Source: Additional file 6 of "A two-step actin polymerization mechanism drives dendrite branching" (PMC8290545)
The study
The authors film the PVD sensory neuron in living worms as it builds its branched dendrites, and test what several actin regulators do, including the WAVE Regulatory Complex and UNC-34, the worm Ena/VASP protein.

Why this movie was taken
To follow UNC-34 in developing dendrites. A third-larval-stage (L3) worm, mounted in levamisole under agarose, expresses full-length UNC-34 fused to GFP (green) and a membrane marker, myristoylated mCherry (red, dendrite shape), both from a PVD promoter; overlap looks yellow. The figure legend and strain list indicate an otherwise wild-type worm, but the main text says unc-34 null, so the background is unsure. Single panel, spinning disk, 63x; by the methods, each frame is a maximum projection of 3 planes 0.75 µm apart. One frame every 15 s; printed clock 00:00 to 07:45 (min:s). Scale bar 5 µm. White arrows and arrowheads were added by the authors.

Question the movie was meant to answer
Where is UNC-34:GFP within developing PVD dendrites, and how does its distribution relate over time to changes in the branches?

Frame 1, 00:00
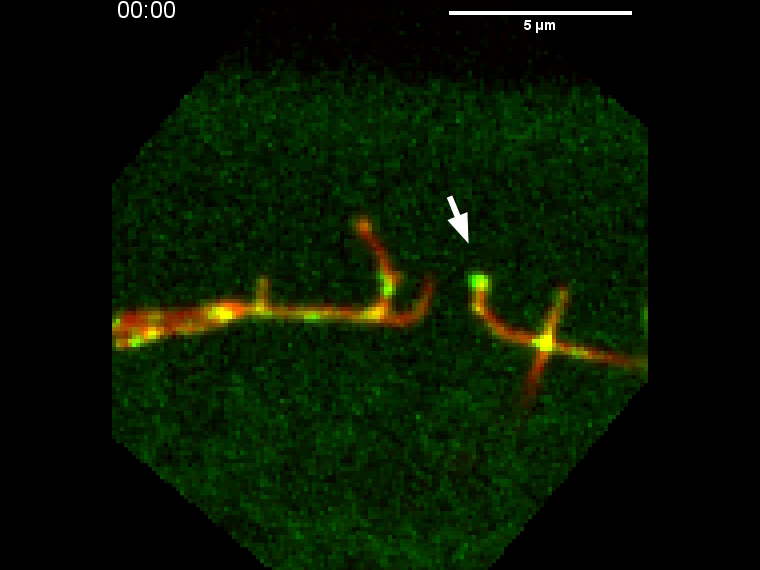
PVD is a sensory neuron that spreads its dendrites between epidermis and body-wall muscle in repeated, candelabra-like units. In other work, epidermal ligands such as SAX-7 and MNR-1 guide these branches through the receptor DMA-1, which, with HPO-30, recruits actin regulators including the WAVE complex. WAVE activates Arp2/3 to nucleate branched actin, whereas Ena/VASP proteins such as UNC-34 bind barbed ends, speed filament elongation and oppose capping. The movie asks whether UNC-34 gathers where branches start, extend or withdraw.

Here two dendrite segments, probably tertiary branches of neighbouring units, end in upturned tips facing each other across roughly 1 µm. PVD sister branches are known to repel on contact, so this gap may reflect self-avoidance, though no contact is seen here. Short side branches rise from both segments, as expected of an arbor still being built.

UNC-34 is unevenly distributed. It is concentrated at the arrowed tip, while the opposing tip shows mainly membrane marker. It also sits at several branch bases, in spots along the shaft, and partway up the longest side branch beside a small bulge, possibly a new branch site. Tip enrichment is therefore selective, and one frame cannot say whether the enriched tip is growing.

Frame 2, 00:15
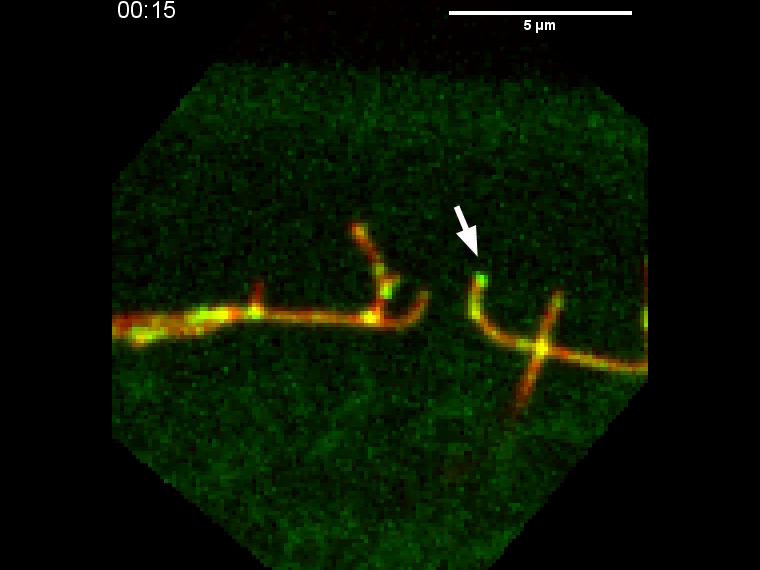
UNC-34 is being redistributed within seconds while the branches themselves change little. It remains concentrated at the arrowed tip, but the patch is smaller, and more now lies at the bend just behind it. Some UNC-34 may have left the tip for the shaft, though exchange with a soluble pool or a focus change could look the same. Measured from the nearby branch crossing, this tip has gained only about 0.1 µm, too little to call growth.

The short left side branch shows the same shift without a clear length change: UNC-34 ran thinly along it at 00:00 and is now gathered at its base.

The opposing, UNC-34-poor tip looks slightly shorter, by 0.3 µm at most, which could be an early withdrawal, but it was faint before and may have tilted out of focus.

UNC-34 persists at the main branch bases and beside the bulge on the longest side branch, which now projects more distinctly, while a spot along the intervening shaft has faded. Branch points thus seem to hold UNC-34 more stably than the shaft, perhaps because actin is retained there, though actin is not labelled.

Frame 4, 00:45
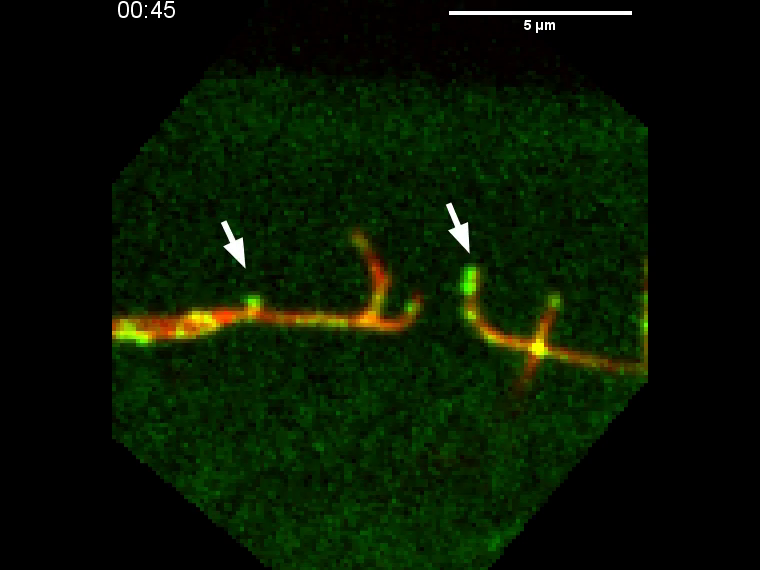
The short left side branch now arrowed is withdrawing, and its end has shrunk back onto an UNC-34 patch. UNC-34 lay at its base at 00:15 and formed a patch about 0.4 µm above the shaft by 00:30. The patch is at the same height at 00:45, but the branch has lost about 0.2 µm in that step and about 0.35 µm since 00:00, so the patch now caps it. UNC-34 moved outward only at first, whether carried with actin or recruited from the soluble pool; its place at the tip now comes mainly from the withdrawal. Tip UNC-34 therefore need not mean extension.

The first arrowed tip has gained roughly another 0.1–0.2 µm while its UNC-34 patch lengthened along the terminal shaft. That fits faster barbed-end elongation there, but is only a correlation.

On the longest side branch, UNC-34 vanished from beside the bulge, which flattened, so a possible new branch probably aborted. UNC-34 also faded at that branch's base, so my view that branch points hold it stably now applies only to the crossing. The opposing tip stopped shortening and gained an UNC-34 spot just behind its end.

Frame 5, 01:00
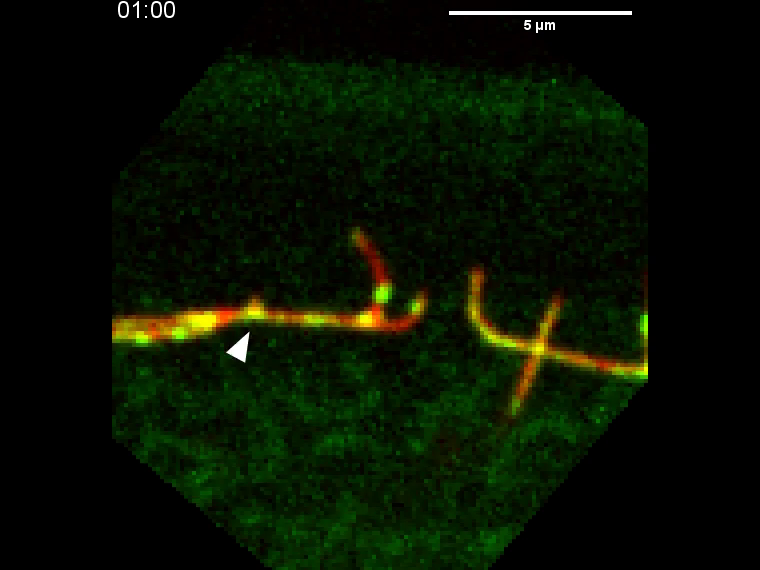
UNC-34's hold on branch tips lasts only seconds. At the short left side branch, it has gone from the tip and is concentrated at the base again (arrowhead), leaving a membrane-marked stub that has stopped shortening but not grown. The first arrowed tip has also lost its patch within 15 s. Weaker UNC-34 now runs along the terminal shaft and bend, and this tip's earlier slow gain has nearly stopped. UNC-34 may be carried rearward with actin, or it may unbind and rebind elsewhere; 15 s sampling cannot separate these. The surrounding tissue texture changed, so focus may have shifted, but membrane is still visible at both tips.

On the longest side branch, a compact UNC-34 spot has formed partway up, and its base has brightened, without a new bulge or any lengthening. UNC-34 at the crossing has dimmed only slightly, about as much as the membrane marker there, and is still a local peak, so the crossing remains the steadiest UNC-34 site so far. The downward branch from the crossing appears about 0.5 µm longer, with some UNC-34 near its end, though refocusing could explain part of this.

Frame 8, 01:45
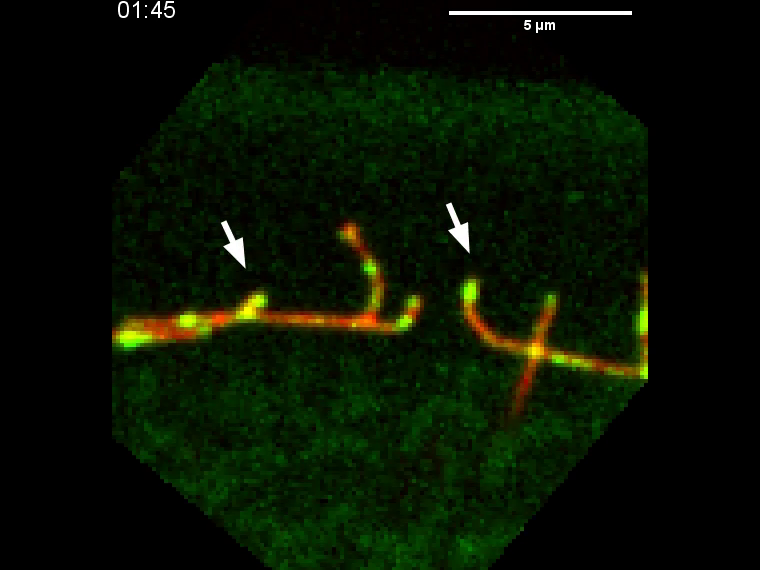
UNC-34 has returned to the tip of the short left side branch, this time with growth. At 01:15 the branch was a membrane-marked stub with little UNC-34. Within the next 15 s UNC-34 filled base and tip, and the branch lengthened by roughly 0.3 µm, leaning sideways; it kept both the length and the UNC-34 at 01:45. Arrival and extension fall within one sampling step, so neither can be placed first. UNC-34 probably aids filament elongation here, but it capped this tip at 00:45 without growth, so it is not sufficient.

The first arrowed tip makes the same point: UNC-34 capped it at 01:15, left by 01:30 and returned by 01:45, yet the tip ended about 0.2–0.3 µm shorter, unless it tilted.

On the longest side branch, UNC-34 briefly occupied the tip, then the mid-shaft, while the base patch lasted until 01:30 and then dispersed. Its length barely changed, so UNC-34 relocates faster than most branches remodel.

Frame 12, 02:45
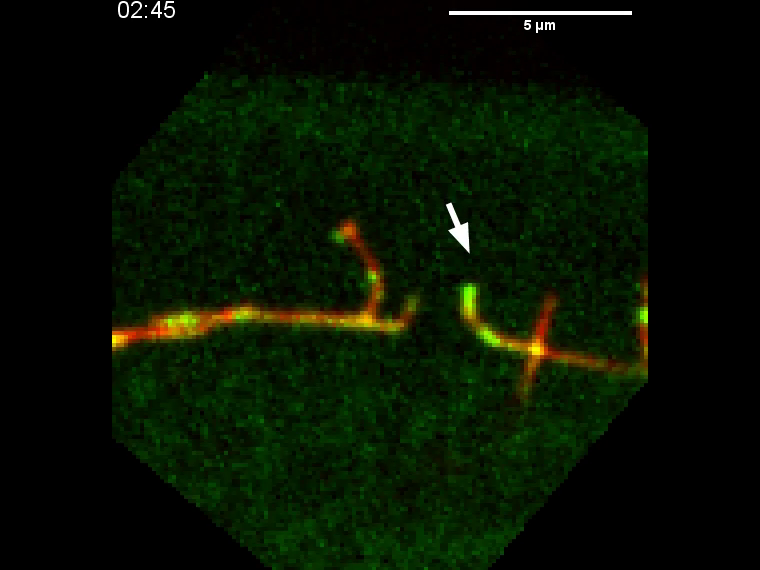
The short left side branch has withdrawn into the shaft, undoing its recent growth. UNC-34 left it by 02:00, while a membrane-marked stub still stood. A shorter stub regained UNC-34 at its tip at 02:15, yet it was only a bump by 02:30 and is nearly flat now. Loss of UNC-34 may have left barbed ends open to capping, letting actin disassembly win, but its brief return did not rescue the branch. UNC-34 could equally have left because the actin was already coming apart.

The first arrowed tip is also withdrawing, although it kept UNC-34 at every time point for this minute: it has lost about 0.2–0.3 µm, unless it tilted. My claim that tip occupancy lasts only seconds was too general, and steady occupancy evidently does not hold a tip in place. In other work UNC-34 is needed for tertiary dendrites to retract in self-avoidance [PMC6605669], so tip UNC-34 need not signal growth.

On the longest side branch, UNC-34 reached the tip by 02:15 and now sits on one side of it, perhaps in a tiny new protrusion whose membrane is too faint to confirm. The downward branch from the crossing looks shorter, unless it tilted out of focus.

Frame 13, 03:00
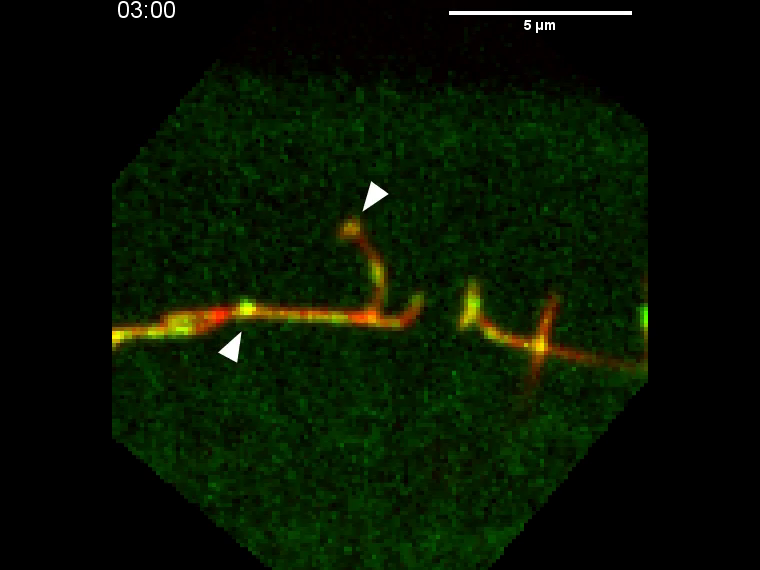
UNC-34 has gathered again where the short left side branch withdrew. Over 15 s, the diffuse patch there became a compact, bright spot (arrowhead), while the membrane remains nearly flat. The site may keep some actin or membrane cue that recruits UNC-34 after the branch has gone, perhaps priming another attempt. Equally, UNC-34 may be collecting on leftover filaments, so it does not yet mark a new branch.

At the longest side branch, UNC-34 now overlaps the membrane-marked tip (arrowhead), which is slightly broader but no longer. The separate protrusion I suggested at 02:45 is not confirmed: UNC-34 was offset to the same side at mid-branch, so movement between channel exposures could explain it. The mid-branch UNC-34 persists, while the base has lost some.

UNC-34 has weakened at the first arrowed tip and the bend behind it, without withdrawal. A tiny membrane-marked spur beside the bend could be a new protrusion, but is too small to call.

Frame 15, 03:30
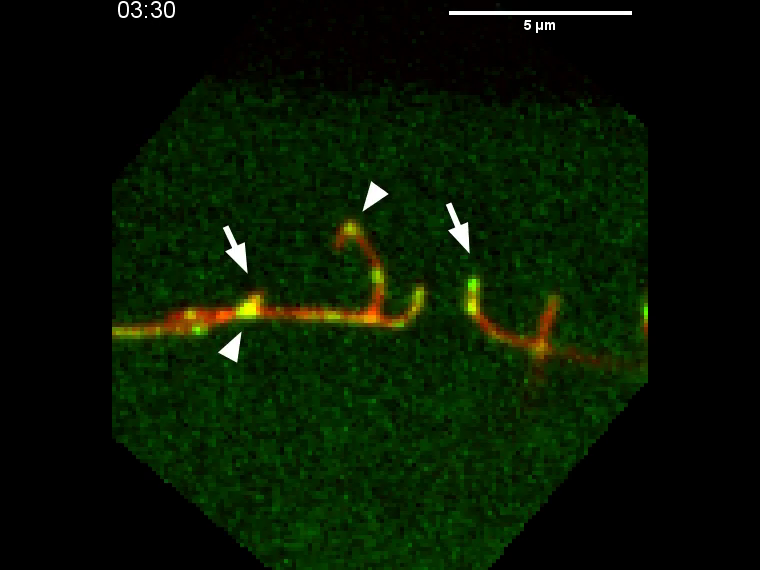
The site where the short left side branch withdrew has sent out a new protrusion, and here UNC-34 clearly gathered first. Its patch, compact at 03:00, was larger by 03:15 with the membrane still nearly flat; by 03:30 a stub of roughly 0.4 µm leaned out of it. This order fits the priming idea, with UNC-34 probably shielding and elongating barbed ends until they push the membrane out. But WAVE and Arp2/3 may start the process unseen, with UNC-34 collecting on filaments they have already built, and the frames cannot separate these. In fly sensory neurons, actin patches likewise settle at sites where new dendrites then emerge [PMC6168249]. Most UNC-34 remains at the stub's base.

The longest side branch has bent into a hook: its membrane now extends about 0.4 µm beyond the UNC-34 spot, which sits at the bend. UNC-34 may have marked where this outgrowth began, but its tip advanced with little UNC-34 visible.

At the first arrowed tip, UNC-34 moved to the bend at 03:15 and recapped the tip by 03:30 without clear growth. The spur beside that bend has gone, so it was not a lasting branch. The opposing tip gained about 0.2 µm with UNC-34 along it.

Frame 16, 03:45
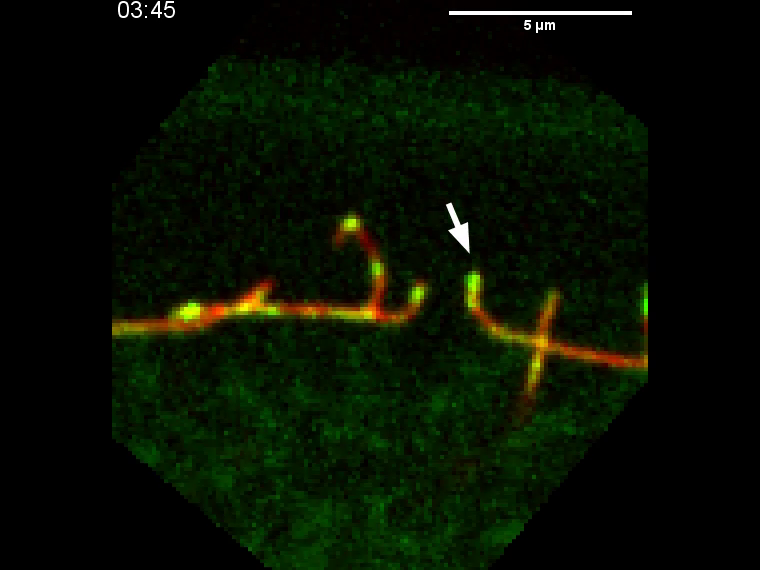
The short left side branch keeps extending as its base releases UNC-34. The stub has gained roughly another 0.3 µm along the same slant, while the dense basal patch has broken into weaker UNC-34 at the base, partway up the stub and in the adjoining shaft. The leading end is mostly membrane marker. UNC-34 therefore gathered before this outgrowth but is not concentrated at its advancing tip. It may have primed filaments that now elongate with little of it, or the tip may hold too little to see.

About 1.7 µm along the shaft, on the side away from the hooked branch, UNC-34 has condensed into a bright patch on the swollen stretch of dendrite beside this branch. That swelling has carried UNC-34 since the start without sending out a branch, so the patch may be another priming site or simply a standing pool.

The hooked branch has not lengthened, though UNC-34 is more intense at its bend.

The downward branch from the crossing and the adjacent shaft appear together as the tissue texture changes, so refocusing probably explains this and weakens my earlier readings of that branch's length changes.

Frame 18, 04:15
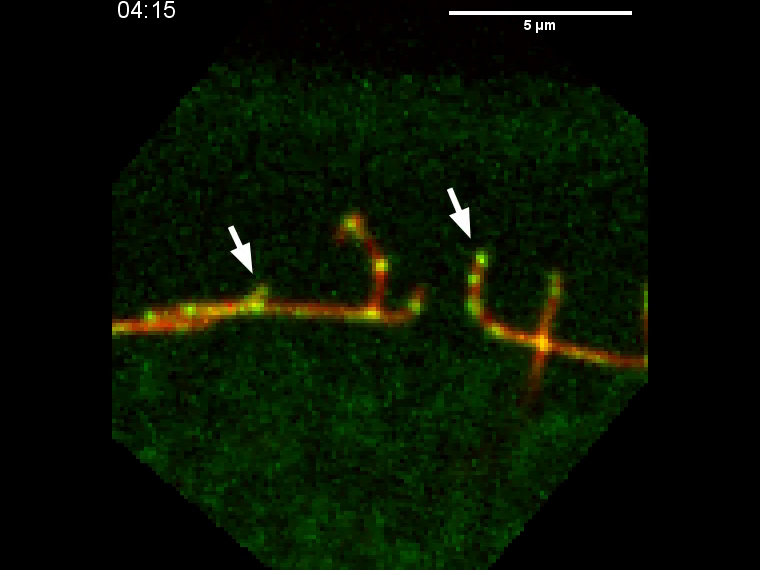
UNC-34 now builds up along a growing branch end. At the first arrowed tip it filled the whole terminal shaft by 04:00, as the tip gained about 0.3 µm, then broke into spots at the tip, mid-shaft and bend while the tip gained about 0.2 µm more. This is its clearest growth yet, and it continued after most UNC-34 had dispersed, so UNC-34 probably lengthens filaments whose extension outlasts the dense patch.

The upward branch from the nearby crossing shows UNC-34 at its tip at 04:00 and is about 0.4 µm longer by 04:15. The downward branch has faded again, so a focus change may contribute to this gain.

The short left side branch has lost about 0.3 µm in two steps: about 0.1 µm by 04:00 with little UNC-34 at its tip, then about 0.2 µm more while UNC-34 spread from its base to its tip. UNC-34's return did not stop this withdrawal.

The bright patch on the swelling spread out without a protrusion, so that accumulation did not lead to a branch. The opposing tip lost its UNC-34 and regained some behind the end, losing about 0.2 µm.

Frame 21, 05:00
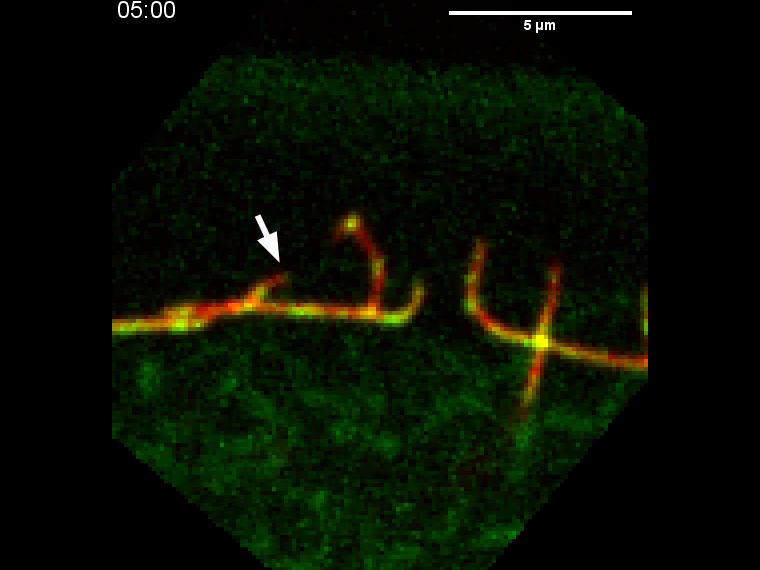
The short left side branch has re-extended, with UNC-34 filling it first and then trailing its advancing end. UNC-34 capped the tip at 04:30 and lined the stub at 04:45. By 05:00 the branch had gained roughly another 0.4–0.5 µm, its fastest growth so far, leaving UNC-34 in the proximal half and mostly membrane marker at the end. UNC-34 may first lengthen and protect filaments that then push with little of it present, or membrane may outrun its recruitment. The focus shift came at 04:45, so it probably does not explain this last gain.

The first arrowed tip follows a similar order: it dipped by about 0.2 µm at 04:30 while UNC-34 lined its terminal shaft, then UNC-34 thinned as the tip gained about 0.4–0.5 µm, though refocusing may contribute.

The upward branch from the crossing does not fit this pattern. It kept its gain through the focus changes and is now another 0.2–0.3 µm longer, while UNC-34 has almost left its upper half. Local accumulation before growth is thus one pattern, not a requirement at visible levels.

UNC-34 left the hooked branch's tip by 04:45 and returned by 05:00 without a length change, so such cycling need not produce growth.

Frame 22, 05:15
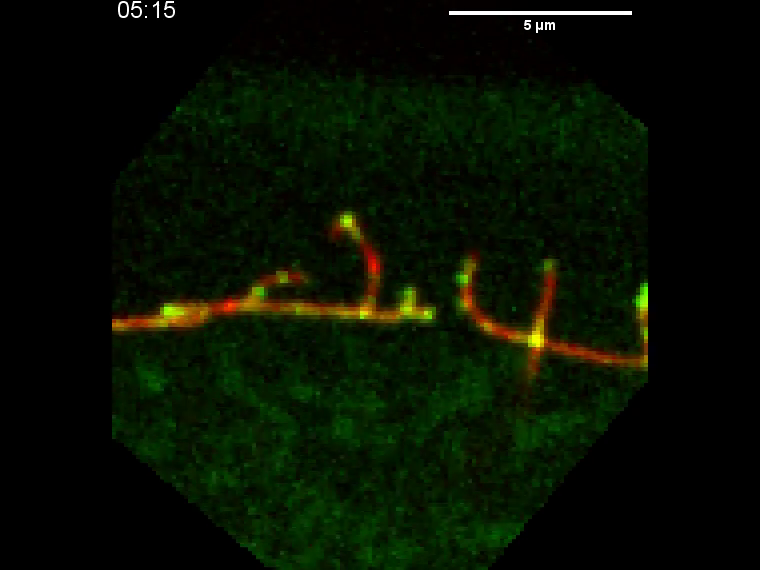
The dendrite end facing its neighbour has forked, sending a new protrusion of roughly 0.4–0.5 µm from its bend into the gap while its original upturned end remains, slightly shorter. UNC-34 had gathered at this bend by 05:00, and it now fills the upturned stub and caps the new tip. Again it precedes outgrowth, but here it also occupies the advancing end, so trailing behind the tip is not a general rule. UNC-34 probably helps elongate filaments at the bend. Refocusing, suggested by fading of the downward branch from the crossing, could exaggerate the gain.

The short left side branch is growing faster still, by about 0.6 µm in this 15 s and about 1 µm since 04:45. UNC-34 sits at its base and near where its tip was at 05:00, leaving mostly membrane marker beyond.

The gap has narrowed from about 1.1 to 0.7 µm. Across it, the first arrowed tip looks about 0.4 µm shorter, with UNC-34 concentrated partway along it. No contact is visible, so this is not yet evidence of repulsion. The upward branch from the crossing keeps the length it gained, and a small UNC-34 spot has returned to its tip.

The hooked branch concentrates UNC-34 at its bend and loses it mid-branch without lengthening.

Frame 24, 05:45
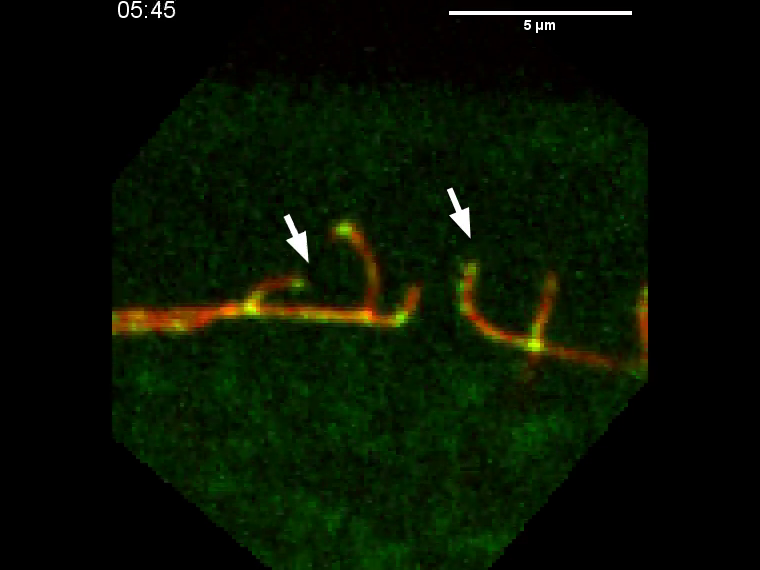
The forked dendrite end has resolved back to one process, with UNC-34 gathered at its base rather than its tip. Fifteen seconds after appearing, the sideways protrusion was about 0.3–0.4 µm shorter and had lost the UNC-34 at its tip. By 05:45 it was gone, while the upturned end had regrown by roughly 0.2–0.3 µm, mostly as membrane marker. The protrusion may have withdrawn as its neighbour extended, or swung upward and merged with it. Either way, my earlier point that UNC-34 caps an advancing tip held only briefly here.

The short left side branch has paused after its fast growth, and UNC-34 has caught up with its end, capping the tip at 05:30 and 05:45 (arrow) while also concentrating at the base. UNC-34 at the tip may stabilise filaments there or prime another extension.

The other arrowed tip, after shortening by about 0.5 µm since 05:00, carries UNC-34 distally without growth. The upward branch from the crossing is about 0.3 µm shorter, but its downward partner has faded too, so refocusing may contribute.

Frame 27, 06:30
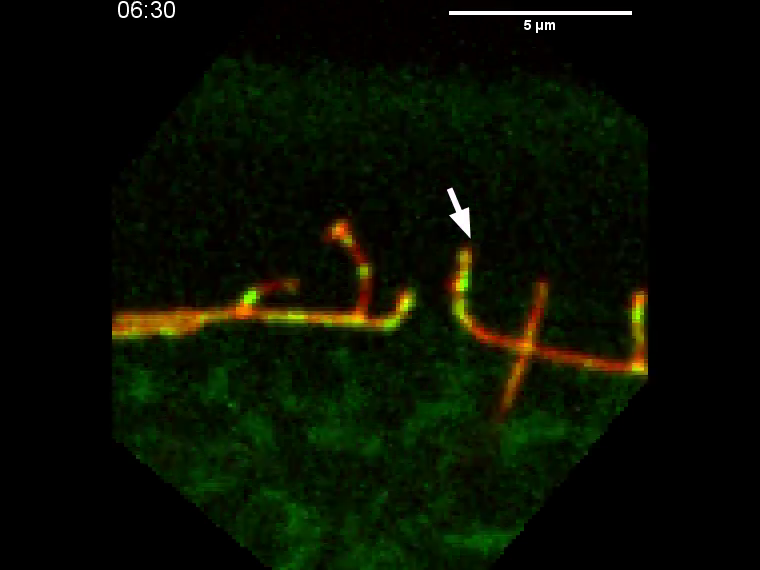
The first arrowed tip has gone through another cycle in which UNC-34 loads first and then lags behind growth. UNC-34 capped the tip at 06:00 and spread back along the terminal shaft by 06:15. By 06:30 the tip had gained roughly 0.5 µm in all, mostly in the last 15 s, with dense UNC-34 left behind its end. UNC-34 probably elongates and protects filaments that go on pushing as it thins at the tip. However, the downward branch from the crossing reappeared in that same step, so refocusing may exaggerate the gain. A faint membrane bulge beside the patch could be a new branch site, but has only one time point.

The short left side branch held UNC-34 at its tip until 06:15, then showed it concentrated just above the base, with no clear length change. My suggestion that tip UNC-34 primed another extension is therefore not borne out so far.

UNC-34 also moved from bend to tip in the opposing end, and left the hooked branch's end for spots farther back, without growth in either.

